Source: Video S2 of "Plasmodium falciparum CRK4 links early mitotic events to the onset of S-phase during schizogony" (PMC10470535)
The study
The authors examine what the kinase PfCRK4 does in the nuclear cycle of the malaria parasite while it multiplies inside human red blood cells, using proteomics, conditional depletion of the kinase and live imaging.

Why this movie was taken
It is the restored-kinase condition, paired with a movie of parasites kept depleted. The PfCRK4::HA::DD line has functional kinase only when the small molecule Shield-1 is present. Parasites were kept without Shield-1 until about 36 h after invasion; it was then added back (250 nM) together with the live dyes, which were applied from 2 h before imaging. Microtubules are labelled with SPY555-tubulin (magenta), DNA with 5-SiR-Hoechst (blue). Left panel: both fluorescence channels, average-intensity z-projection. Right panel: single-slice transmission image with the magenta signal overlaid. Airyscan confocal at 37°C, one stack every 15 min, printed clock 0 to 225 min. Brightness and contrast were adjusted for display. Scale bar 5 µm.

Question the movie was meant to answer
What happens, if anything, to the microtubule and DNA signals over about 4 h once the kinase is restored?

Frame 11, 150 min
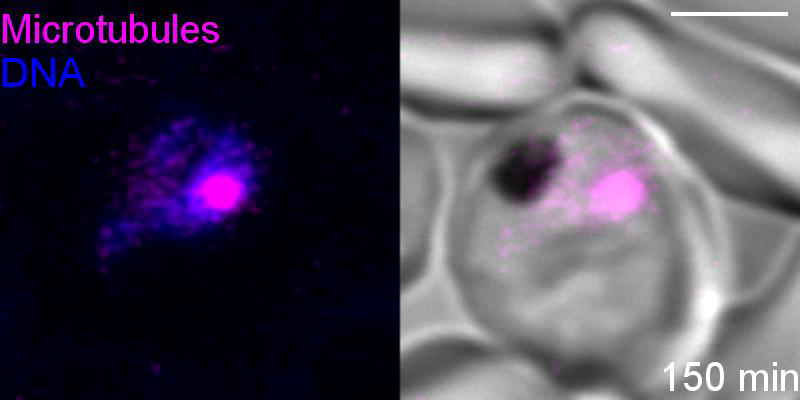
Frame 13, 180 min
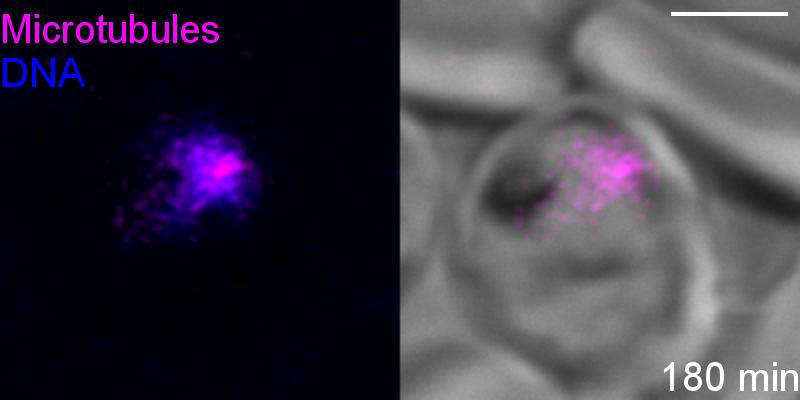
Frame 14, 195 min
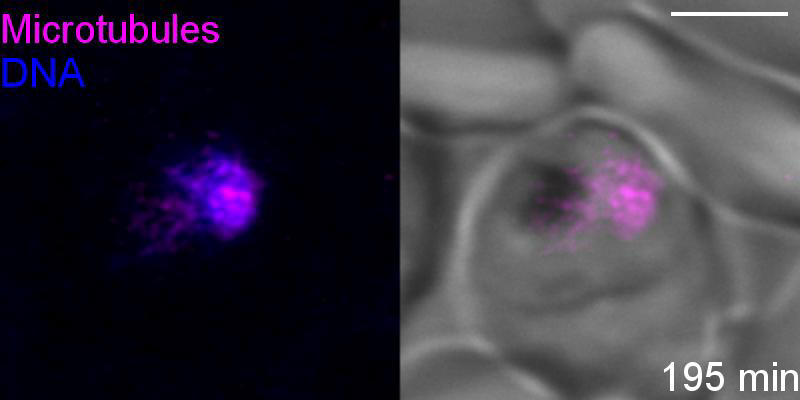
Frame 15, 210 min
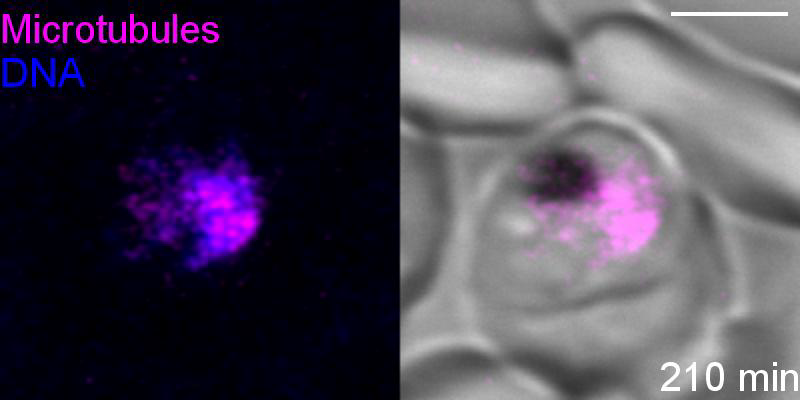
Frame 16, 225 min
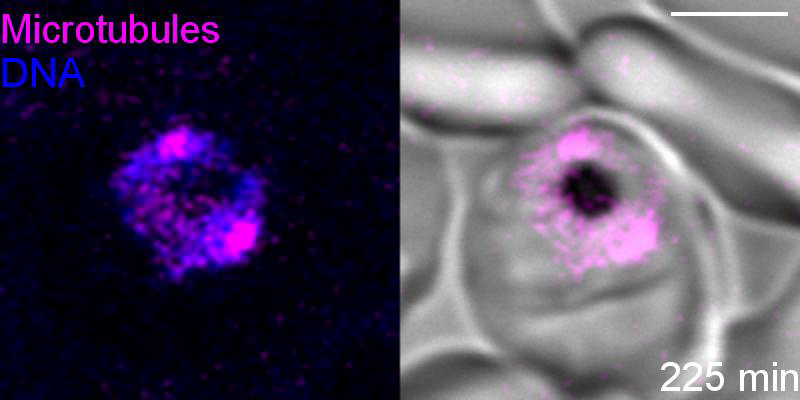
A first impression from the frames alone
The second microtubule pole appears almost where a DNA- and tubulin-positive patch lay 90 min earlier. Seen: at 135 min a small DNA patch, with tubulin also visible in the transmission overlay, stands apart from the main mass. It lies at the tip of a DNA arm visible in several frames from about 90 to 165 min. The second tubulin focus at 225 min lies within roughly half a micrometre of that position by eye. The site has little signal from 180 to 210 min, when the image is dim or defocused. The notes treat the patch as an arm tip and do not link it to the later pole. Inference: the nuclear envelope may already extend around the vacuole, so the moving pole travels along a preformed lobe. Alternatively, a second plaque or small DNA body was already there and became visible only when it turned into view. The second option would weaken the reading that the poles separated between 210 and 225 min.

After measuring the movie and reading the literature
Second spindle pole appears near earlier DNA lobe
In one malaria parasite with its kinase restored, the second microtubule pole appeared about 0.3–0.5 µm from where a lobe of DNA had been seen 90 minutes earlier, but the faint tubulin there had faded in between and the match could be chance, so it is probably not an early second pole.

What could not be tested comes first. The movie is a projection, so the depths of the patch and the later pole cannot be compared, and there is no envelope or plaque marker. One available test, whether the other dividing cell places its pole at its lobe beyond chance, came out negative.

The first reader saw that the second microtubule pole at 225 min appears where a DNA patch stood at 135 min. In this one cell the match is real in two dimensions: 0.51 µm apart in raw pixels, about 0.3 µm after correcting a shift after frame 12. Only 1.5 to 4.2% of the distant nuclear area is that close, though two arm tips and several frames were available to choose from.

The patch is the tip of a DNA arm. Its DNA peak stays near one place from 120 to 165 min and is joined to the main mass by an arch. Its tubulin is weak: 107 against 254 at the pole, with speckles of 109 to 145 elsewhere at 90 to 120 min. Against my reading, at 135 min it is the brightest tubulin site at that distance from the pole. It then fades to near background by 165 min while DNA remains. A focus as bright as the later one would have survived heavy blur, so an assembled second pole waiting there is unlikely. A plaque without microtubules, or one outside the stack, is not excluded.

The best reading is that the nucleus already extended beside the vacuole and the spindle elongated into that region. At 210 min a weak tubulin-free DNA peak lies about 0.5 µm from the patch, above background, while bright tubulin clusters on the main-pole side; at 225 min the poles are 4.9 µm apart. But the lobe is not outstanding at 195 to 210 min (rank about 0.8), frames are dim, and movement itself was not imaged.

The unperturbed cell of Video S3, printed as Figure 4A, also has a tubulin-poor lobe before separation. Its second pole lies no closer to the lobe than 18 to 34% of the distant nucleus. It supports lobes before division, not guidance. The depleted cell of Video S1 showed no separation in the frames viewed.

The nearest paper I opened, PMC8473725, describes centrin duplication promptly followed by elongation; interpolar spindles and dumbbell nuclei are known. What remains new is a place match in one cell, with chance a strong rival. It does not by itself weaken late pole separation.

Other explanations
1) Coincidence in a confined space (about 30%). For: one cell, two arm tips and several frames to choose from, S3 at chance level, haemozoin moves about 1.8 µm between the frames so the relation to the vacuole is not kept. Against: only 1.5–4.2% of the far nuclear area is that close in this cell, and the lobe stayed in place over 120–165 min.
2) A second plaque or pole already there at 135 min (about 9%). For: the patch is the strongest tubulin site at that distance from the pole at 135 min. Against: comparable speckles in other frames; tubulin falls to near background by 165 min in reasonably focused frames; a bright focus would have survived blur. A plaque without microtubules, or out of the stack, is not excluded.
3) Separate DNA body or second nucleus (about 3%). Against: the arch at 120, 150 and 165 min.
4) Drift, focus or display artefact making the match (about 3%). The shift is real, but correcting it brings the sites closer; per-frame display scaling cannot be ruled out.

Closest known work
Nearest: PMC8473725 (passages opened): live centrin and tubulin imaging of the first division; tubulin accumulates near centrin, a second centrin focus appears about 65 min after the first, elongation follows promptly and the foci move apart. Same: compact spindle, then separating poles. Differs: no lobe described in the passages read. It also warns that live DNA dyes can inhibit mitotic progression.
PMC8620465 (passages opened): duplicated organising centres move apart joined by an interpolar spindle close to the envelope, dumbbell nuclei; fixed cells.
PMC10727503 (passages opened): plaque duplication and interpolar spindles; fixed cells.
PMC9980825 (passages opened): review; compact spindle of about 550 nm rapidly extends.
PMC10470535 (source): Fig 4A is the closest image.
Left as new: the place match in one cell only.

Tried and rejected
Stage drift as cause of the match: registration reduces the gap. Defocus hiding an existing bright second focus: rejected by the blur test, unless it lay outside the stack. S3 as support for lobe-guided placement: rejected, 18–34% of the far nucleus is as close. 'Patch tubulin is no more than a speckle': only partly held, since it matches speckles in other frames but is the ring maximum in its own frame. Small dot in S1: frames 36, 38 and 39 (R 109–220, D 16–30), 525–570 min, position varying, no earlier patch; not an equivalent. The rim test at 0.3 and 0.5 µm gave zero because its contour missed the focus; the area test in a check replaces it.

